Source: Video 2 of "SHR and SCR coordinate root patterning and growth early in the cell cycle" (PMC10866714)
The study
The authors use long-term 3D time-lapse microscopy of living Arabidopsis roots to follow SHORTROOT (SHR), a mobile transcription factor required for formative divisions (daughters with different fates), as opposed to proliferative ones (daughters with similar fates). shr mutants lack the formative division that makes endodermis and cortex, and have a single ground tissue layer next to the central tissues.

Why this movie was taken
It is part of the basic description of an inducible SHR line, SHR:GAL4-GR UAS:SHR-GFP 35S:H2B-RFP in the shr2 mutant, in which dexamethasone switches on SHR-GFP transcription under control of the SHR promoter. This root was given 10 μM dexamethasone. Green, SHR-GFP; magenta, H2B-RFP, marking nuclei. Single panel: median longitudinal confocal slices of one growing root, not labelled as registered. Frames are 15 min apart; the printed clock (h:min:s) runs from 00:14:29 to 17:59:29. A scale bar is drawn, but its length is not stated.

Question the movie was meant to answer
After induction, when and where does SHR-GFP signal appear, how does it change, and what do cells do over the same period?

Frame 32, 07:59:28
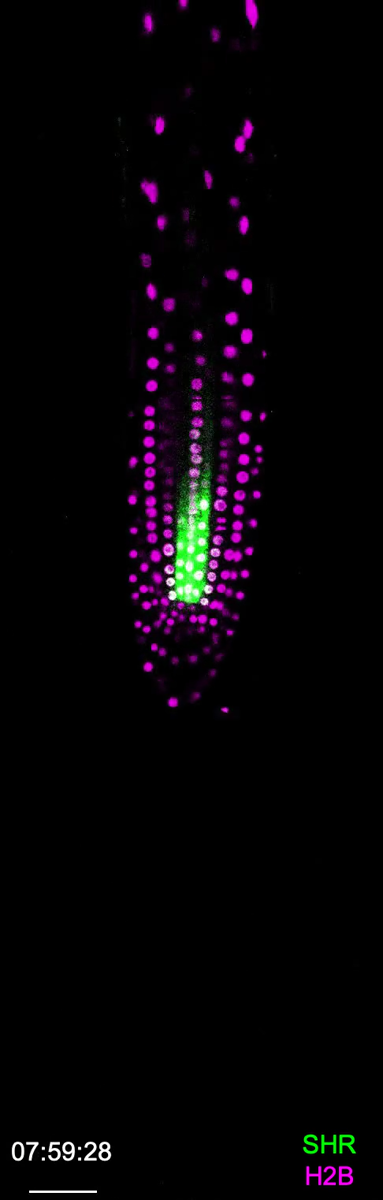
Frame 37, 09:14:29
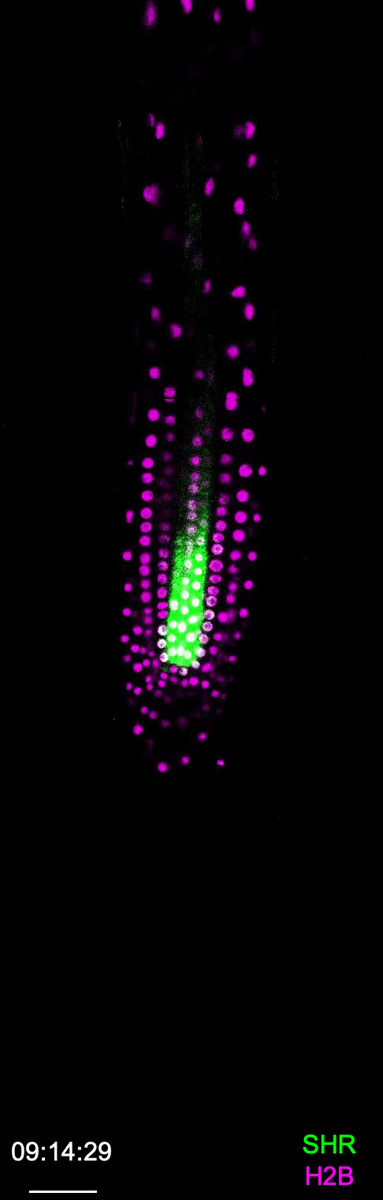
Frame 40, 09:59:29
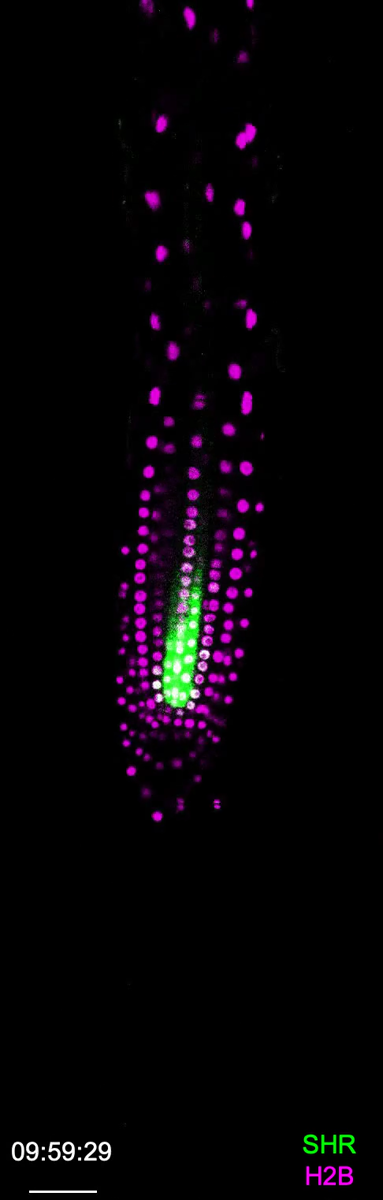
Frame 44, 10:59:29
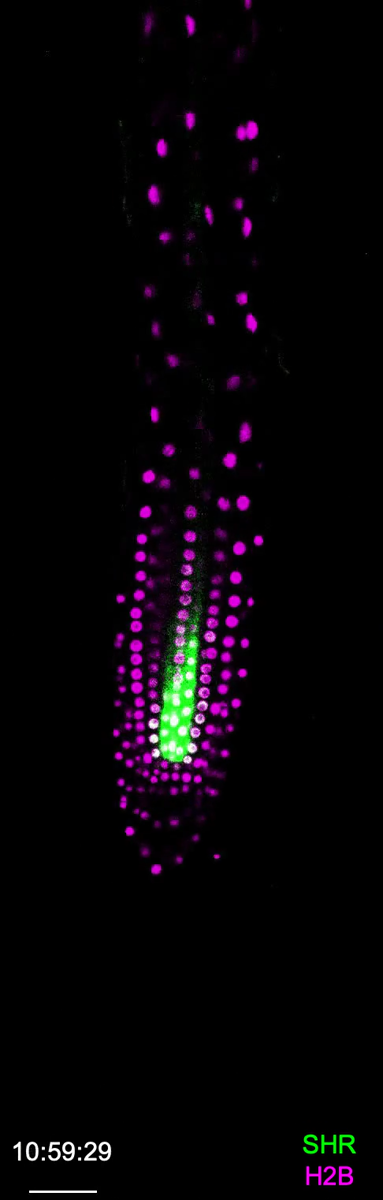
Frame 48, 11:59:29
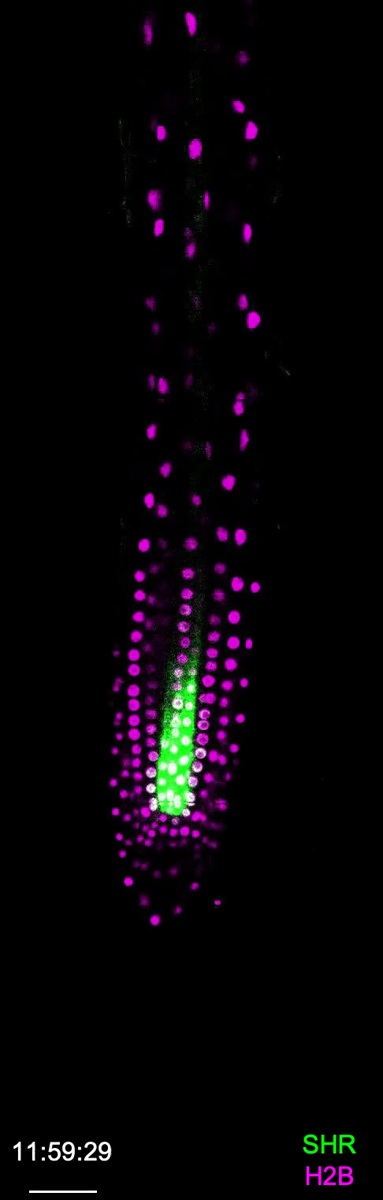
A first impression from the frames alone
SHR drains from individual nuclei before chromatin condenses, whichever division plane follows. Seen: single round nuclei lose most SHR-GFP over about 15 minutes to an hour or more while H2B-RFP is unchanged and adjacent nuclei keep theirs. Compact chromatin or paired nuclei follow (frames 28-32, 33-37, 35-39, 44-50). The loss precedes two proliferative divisions and most formative ones, so it does not encode the plane. Inference: cell-cycle-gated degradation or export would erase SHR each cycle, so each daughter must be resupplied by the stele. That would make the plane decision depend on SHR received earlier in the cycle. The background does not explain this loss.

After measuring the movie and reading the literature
SHR leaves nuclei shortly before cells divide
In two roots with switched-on SHR, the protein faded from 8 of 9 tracked ground-tissue nuclei more than from non-dividing neighbours while the nucleus still looked round before division; the authors already plot a drop at division and discuss it with reviewers, and no test here shows whether the nuclear envelope was still intact.

When a root cell divides, its nuclear envelope breaks down and nuclear proteins spill out. The reader claimed something earlier: SHR drains from single nuclei before chromatin condenses, whichever plane follows. What decides whether this is unusual, an envelope or cell-cycle marker, is missing from these movies, so that test could not be run.

The fall itself is real. In 8 of 9 tracked mitoses in two roots, nuclear SHR-GFP dropped beyond the range of non-dividing nuclei before H2B visibly condensed. In the main movie all four events fell to 0.09-0.42 over 45 minutes, against a control minimum of 0.66. In Video 3 four of five fell to 0.29-0.44, including the authors' boxed cell (98 to 24 while still round); the fifth fell only to 0.70, inside its controls. Both division planes are represented. Plane jumps exist, but two main-movie events contain none.

Some measurements point the other way. One main-movie nucleus lost most of its SHR in a single frame step, as breakdown would predict. Some controls drift down slowly. Two further main-movie tracks were unusable, one with a trace that did not fall. In the native-promoter movie SHR and SCR disperse mainly together as chromatin condenses; none of three mitoses shows a clear full loss beforehand, though one shows SHR falling 199 to 124 over two frames with SCR and H2B also falling.

So mitotic entry empties the nucleus in the counted cells, and in induced ground tissue the decline seems to start before breakdown (about 60%). Degradation, export and dilution are not separated: the cytoplasmic ring shows no lasting gain, but one cell has a small transient rise and the display floor hides weak signal. That SHR must be erased and resupplied every cycle is inference; signal does return in daughters, which re-import would also give. That SHR acts early in the cycle is the paper's own conclusion.

The core fact is not new. Extended Data Fig. 1a plots the drop, Extended Data Fig. 8 shows dispersal at CEI division, and in the Peer Review File a reviewer asks why SHR sharply disappears at mitosis; the authors cite an earlier report, MG132 data and dilution. I could not open that earlier report, nor every figure of this paper. What may remain is the graded onset, seen in two inducible roots only. Imaging every 2-3 minutes with an envelope marker would settle it.

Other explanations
1. Envelope breakdown and dilution alone, with H2B still looking round. For: authors' own suggestion; in Video 11 SHR and SCR fall together in one step (64 to 24, 71 to 25); E2's last step. Against: graded falls over several frames. About 35%.
2. Plane shift or bleaching. Against: H2B mostly stable, neighbours not falling together, events without jumps. About 3%.
3. Gated proteasomal degradation: untested here; authors cite MG132 raising SCR-GFP but not SHR-GFP. About 20%, overlapping the best explanation.
4. Export or lost chromatin/SCR retention: untested, cannot be separated.
5. Falling stele supply: neighbours usually hold or rise; slow drift may contribute to E5.

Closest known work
Nearest paper opened: PMC10866714, the source. Same line and same terminal drop, plotted for a nucleus and discussed in review as coinciding with mitosis. Left as possibly new: the graded onset while H2B is still round, 8 of 9 mitoses, and its unclear presence in native endodermis.
Cruz-Ramirez et al. 2012: attempted as PMC3500399 (id from memory; not in the open collection), not read; known only from the authors' reply as a similar decrease of SHR and SCR at mitosis. It could contain the same timing.
PMC4946880, PMC10095808, PMC3841101: listings only, not opened. Two searches found no paper on SHR loss before envelope breakdown.

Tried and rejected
H2B centre/rim contrast as a prophase marker: too noisy. E6 (129, 101, 89, 113, 81, 15, f49-54) spans plane jumps, uncounted. E7 track rose or held (96 to 126, f57-62) although the strip shows a fall at f61; probably mis-seeded, uncounted and unresolved. The 'E5' seed in a check sat on another nucleus; E5 values come from a check ('N4 left below'). The 'most formative divisions' part of the claim was not counted. Video 5: low-dex decline hours before division is explained by authors as lost induction and normal degradation.

